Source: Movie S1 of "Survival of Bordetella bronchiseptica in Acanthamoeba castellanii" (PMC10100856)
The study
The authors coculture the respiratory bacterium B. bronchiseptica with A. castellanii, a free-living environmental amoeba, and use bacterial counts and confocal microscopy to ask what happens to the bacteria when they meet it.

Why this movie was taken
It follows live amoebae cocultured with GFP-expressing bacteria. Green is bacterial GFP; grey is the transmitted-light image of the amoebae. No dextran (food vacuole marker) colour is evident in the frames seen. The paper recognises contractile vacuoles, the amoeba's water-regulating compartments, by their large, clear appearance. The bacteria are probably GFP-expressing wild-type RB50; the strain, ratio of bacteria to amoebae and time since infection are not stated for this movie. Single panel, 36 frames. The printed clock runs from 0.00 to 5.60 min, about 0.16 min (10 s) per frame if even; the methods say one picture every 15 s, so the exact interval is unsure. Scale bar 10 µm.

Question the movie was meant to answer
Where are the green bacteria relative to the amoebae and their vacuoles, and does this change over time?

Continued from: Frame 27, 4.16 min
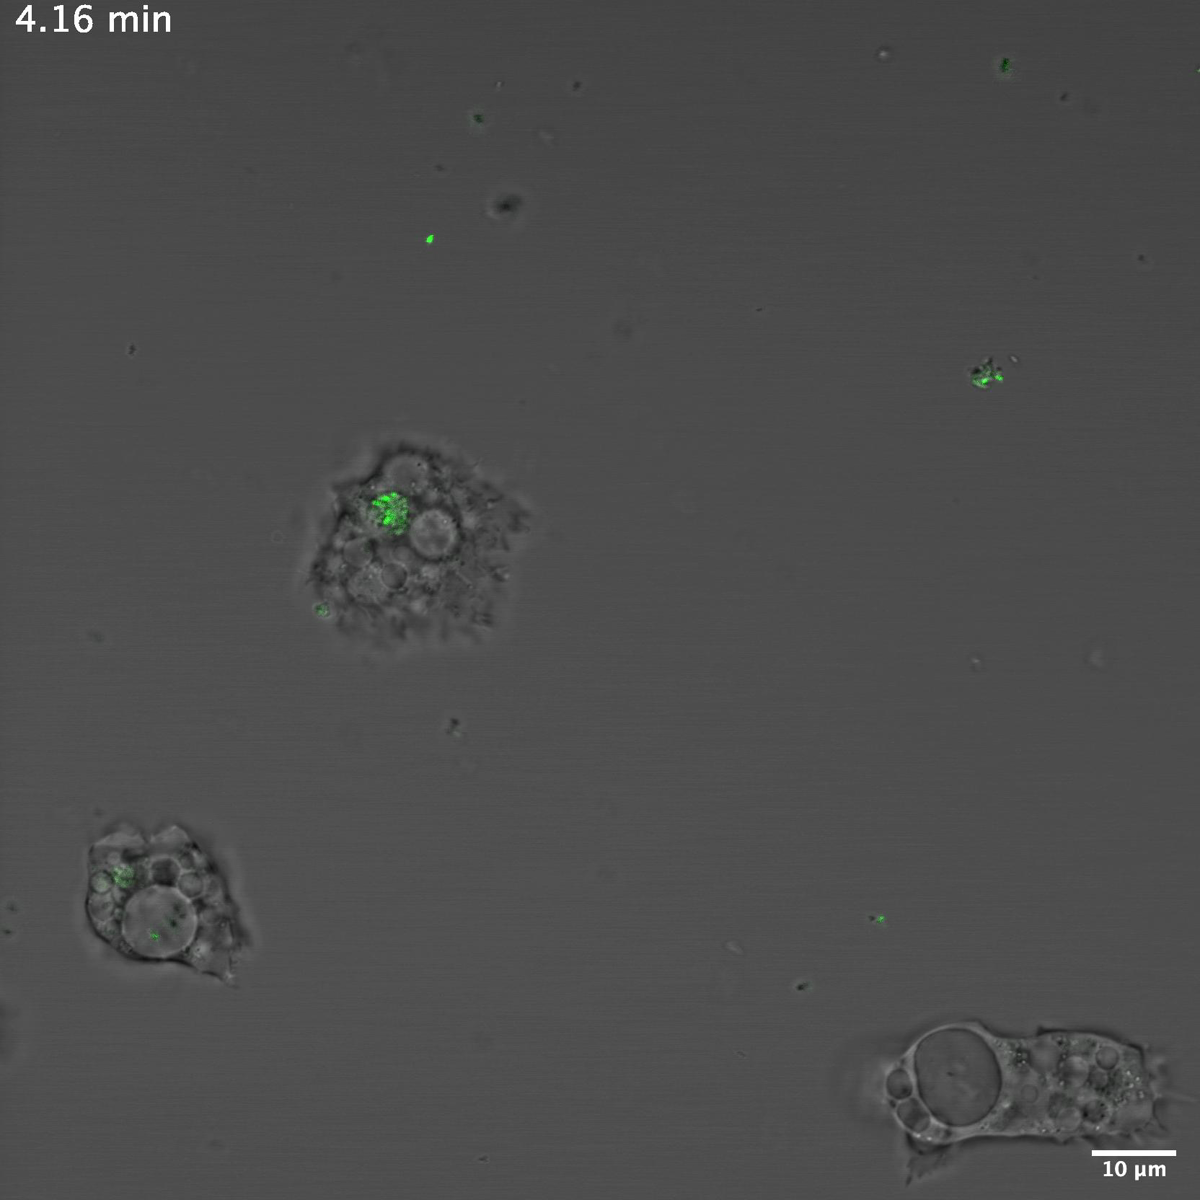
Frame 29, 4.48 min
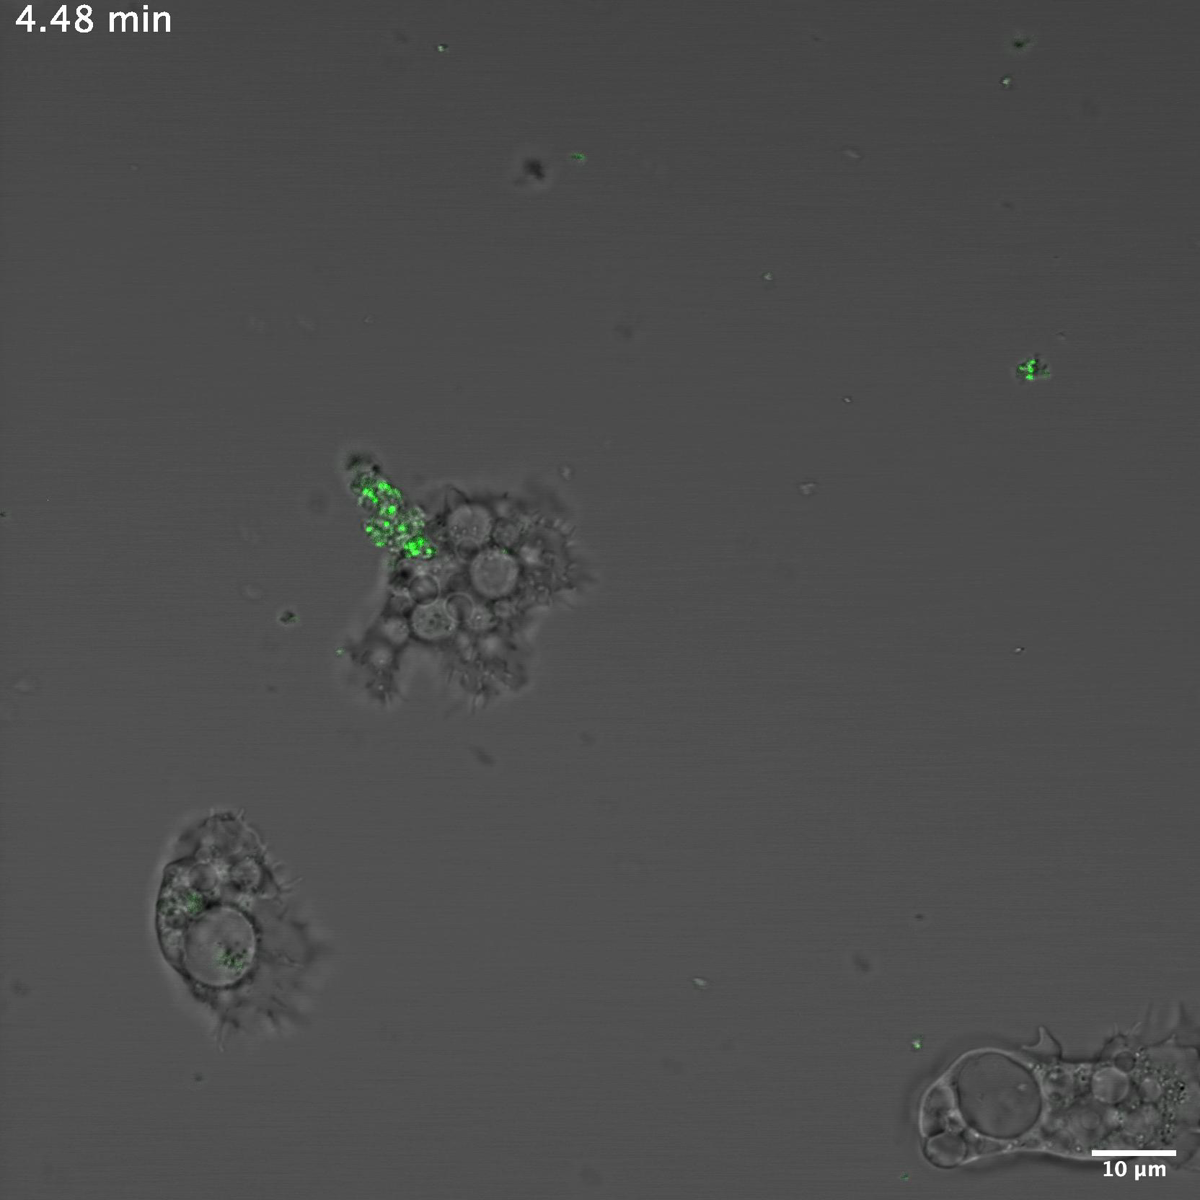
The rounded amoeba is probably expelling its bacteria. Exit is already under way at 4.32 min, when a faint, out-of-focus finger reaches about 8 µm past the margin and the GFP-positive cluster stretches into its base. By 4.48 min, the bacteria form a column about 15 µm long and 5 µm wide, mostly beyond the cell edge, and the former cluster site is nearly empty. Its GFP-positive area, about 34 µm², matches the cluster's at 3.84 min, so most of the visible bacteria have probably moved out together. The bacterial compartment has probably opened at the plasma membrane, with cortical actomyosin contraction squeezing out its contents. The neighbouring clear vacuoles stay full, so release looks specific to that compartment, without showing whether it is contractile or digestive. The bacteria stay together, perhaps through adhesion, matrix or surrounding membrane; a thin, bacteria-filled protrusion remains possible. Persistent GFP suggests many are intact, but does not prove survival.

The particle at this cell's margin is left behind.

The three-lobed amoeba broadens a spiny front while its 9 µm vacuole keeps its bacteria. The upper amoeba's vacuole also stays full.

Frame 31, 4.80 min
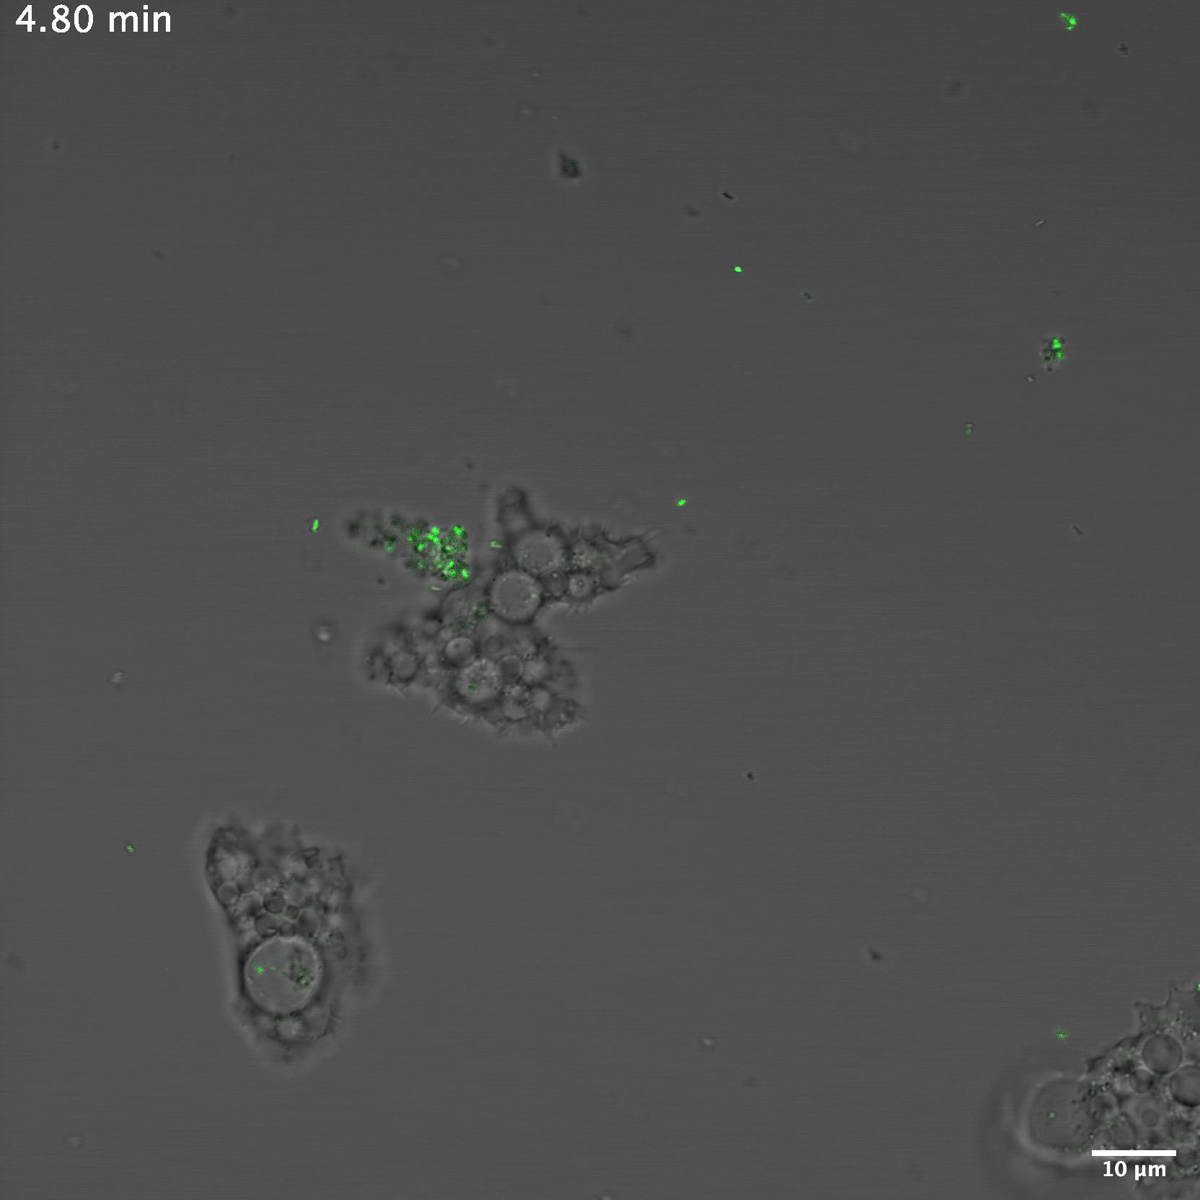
The rounded amoeba has probably expelled most of its bacterial cluster, though not let go of it. The GFP-positive mass swings by roughly 25 to 30° as one body, and by 4.80 min a narrow gap lies along much of its inner end, with contact at most at one corner. No cytoplasm or spiny margin surrounds it, which makes a bacteria-filled protrusion less likely. The bacteria remain packed over about 14 µm, so something still holds them together; loss of GFP at the outer end fits tilting out of focus. Single rods now lie beside the mass, perhaps shed from it, though free bacteria are also common nearby.

Dim GFP remains inside near the former cluster site, so release may be incomplete. The cell narrows into a waist between two lobes, probably through cortical contraction, while its clear vacuoles stay full.

The three-lobed amoeba lengthens, leaving its still 9 µm vacuole near one end; a bright bacterium now lies apart from the group inside. The upper amoeba's vacuole blurs near its rear edge, without clear discharge.

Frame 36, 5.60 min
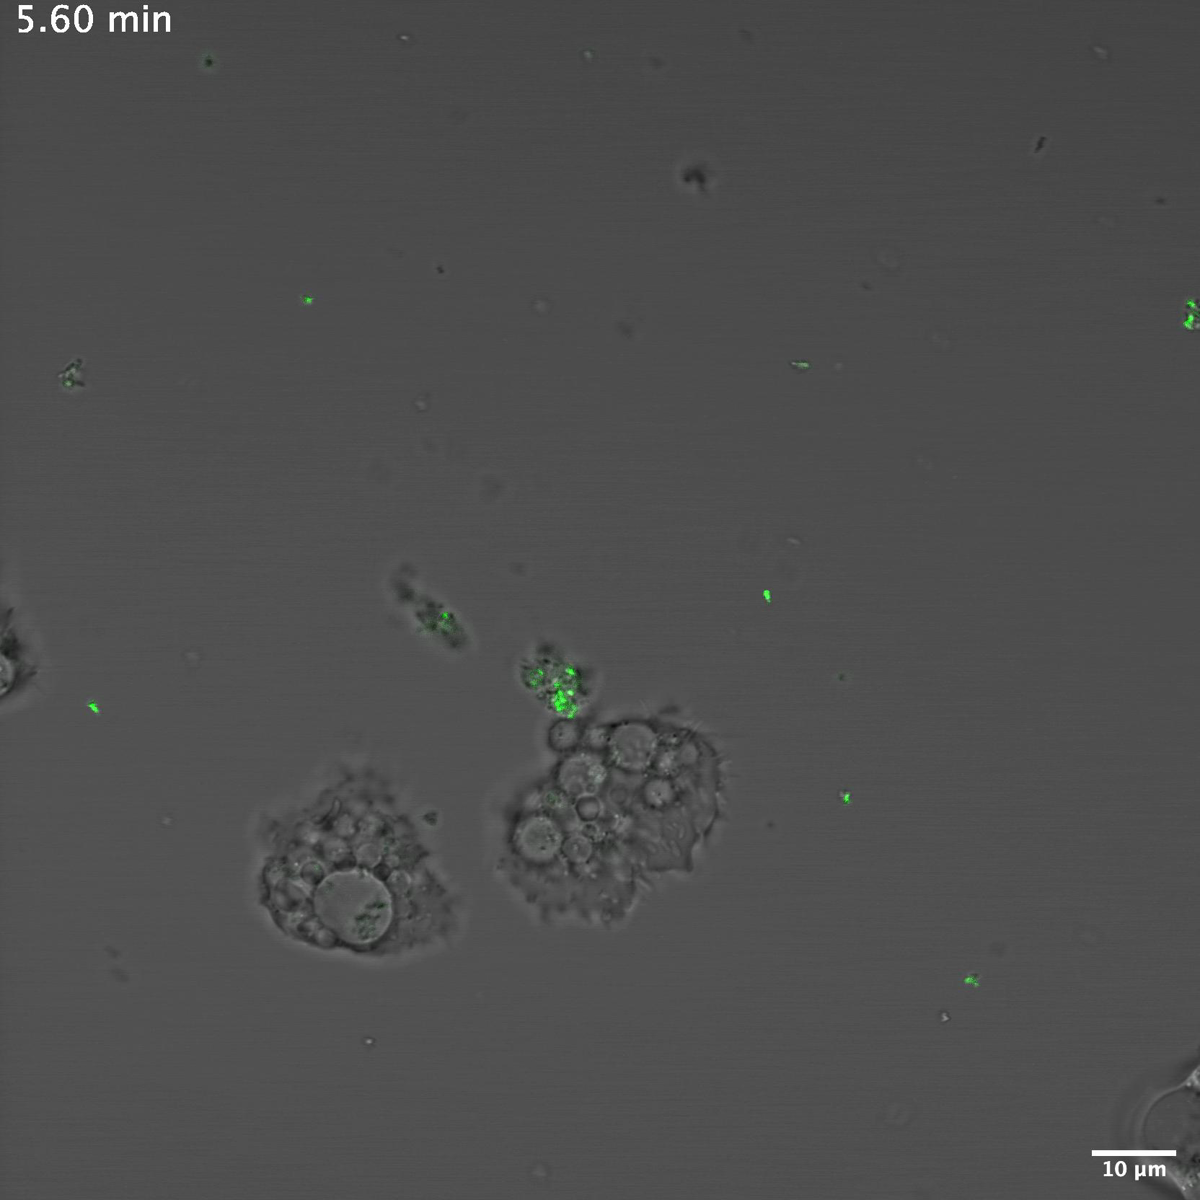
The expelled bacterial mass stays tethered to the rounded amoeba until crawling probably tears it apart. The amoeba withdraws its upper arm and spreads a broad, spiny lobe on the opposite side, probably through actomyosin contraction and actin assembly. The GFP-positive mass is towed by one corner until 5.44 min. By 5.60 min its dim outer part has stayed almost in place while the bright inner clump, about 8 µm across, has moved on about 9 µm with the cell, leaving a gap of about 7 µm. The inner clump still touches a small, clear bulge at the cell margin. That split fits a cohesive extracellular aggregate better than a filled protrusion. The clear vacuoles remain full and faint GFP persists inside, so the releasing compartment is still unidentified.

The three-lobed amoeba retracts its rear while its bacteria regroup inside a vacuole still about 9 µm wide. The upper amoeba's vacuole sharpens again, still large, excluding lasting discharge at 4.80 min. Bacteria are thus retained in some large vacuoles and probably released from one; size and clarity alone do not prove these are contractile.

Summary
*Acanthamoeba* takes up bacteria into membrane compartments while actin-driven crawling, probably helped by myosin II contraction, continually reshapes the cell. Here, at least four amoebae hold GFP-positive bacteria in large vacuoles. In the three-lobed amoeba, bacteria shift, fade and regroup inside a vacuole about 9 µm wide through 5.60 min. The upper of the two touching amoebae also keeps a large vacuole. Its outline narrows from about 10.5 to 9 µm, is missing from 1.60 to 2.08 min over a dark, blurred disc, and is back by 2.24 min with similar contents, so it probably left and re-entered the section. It then widens to about 12 µm by 3.20 min, perhaps by filling.

The rounded amoeba begins with bacteria in a lumen about 12.5 µm wide that narrows over 40 s until by 0.64 min they look tightly packed, through slow fluid loss or a shifted optical section. They stay packed through several changes of direction, apart from a brief outward bulge at 2.88 min that is covered again by 3.20 min. Exit begins between 4.16 and 4.32 min, and by 4.48 min the cluster lies mostly past the cell margin, probably by exocytosis. The mass is towed until 5.44 min and is split by 5.60 min, while the amoeba keeps crawling. No uptake was clearly seen.

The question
The movie answers partly. GFP-positive bacteria lie within large, clear vacuole outlines (0.00, 2.24 min), in smaller, dimmer compartments (1.44 min) and free outside. In the three-lobed amoeba they remain inside throughout. In the rounded amoeba their location changes: inside at 3.84 min, mostly beyond the margin by 4.48 min, and clearly outside at 5.60 min. The authors' supplement describes this movie as intracellular *B. bronchiseptica* escaping from the contractile vacuole; the escape is visible, but this movie alone does not identify the compartment. Size and clarity fit contractile vacuoles, yet no full fill-and-discharge cycle was confirmed, no dextran signal is evident, and a single optical section cannot prove enclosure. Bacterial survival, and transfer between compartments, were not shown.

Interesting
1. The amoeba releases bacteria as a cohesive mass and crawls on, with neighbouring vacuoles full. This suggests non-lytic release from one compartment, with adhesins, matrix or membrane binding the bacteria. In other work, *Vibrio cholerae* both leaves *A. castellanii* food vacuoles by exocytosis and colonises the contractile vacuole (PMC6110790), and packed *Campylobacter jejuni* aggregates are found outside *A. polyphaga*, most likely expelled (PMC3819376). Release: fairly sure; binding and route: unsure. Test with a membrane dye, a contractile-vacuole marker, matrix staining, adhesin mutants and viability plating.

2. The three-lobed amoeba's vacuole stays about 9 µm wide for 5.6 min, although contractile vacuoles normally expand and contract rhythmically (PMC6110790). It may be a swollen phagosome, or bacteria may stall the cycle. Spaciousness is not decisive: in *A. polyphaga*, giant, roomy vacuoles holding heat-killed *C. jejuni* were dextran-positive and digestive, while live bacteria sat in tight, dextran-negative ones (PMC3819376). No discharge seen: fairly sure; cause: unsure. Test with dextran, a contractile-vacuole marker, osmotic shifts and uninfected controls.

3. Bacteria are bright in some compartments and dim in others of the same cell. Since acid weakens many GFPs, bright compartments may be less acidic or less digestive. Low confidence, because focus also changes brightness. Test with z-stacks, a pH-insensitive reporter and LysoTracker.

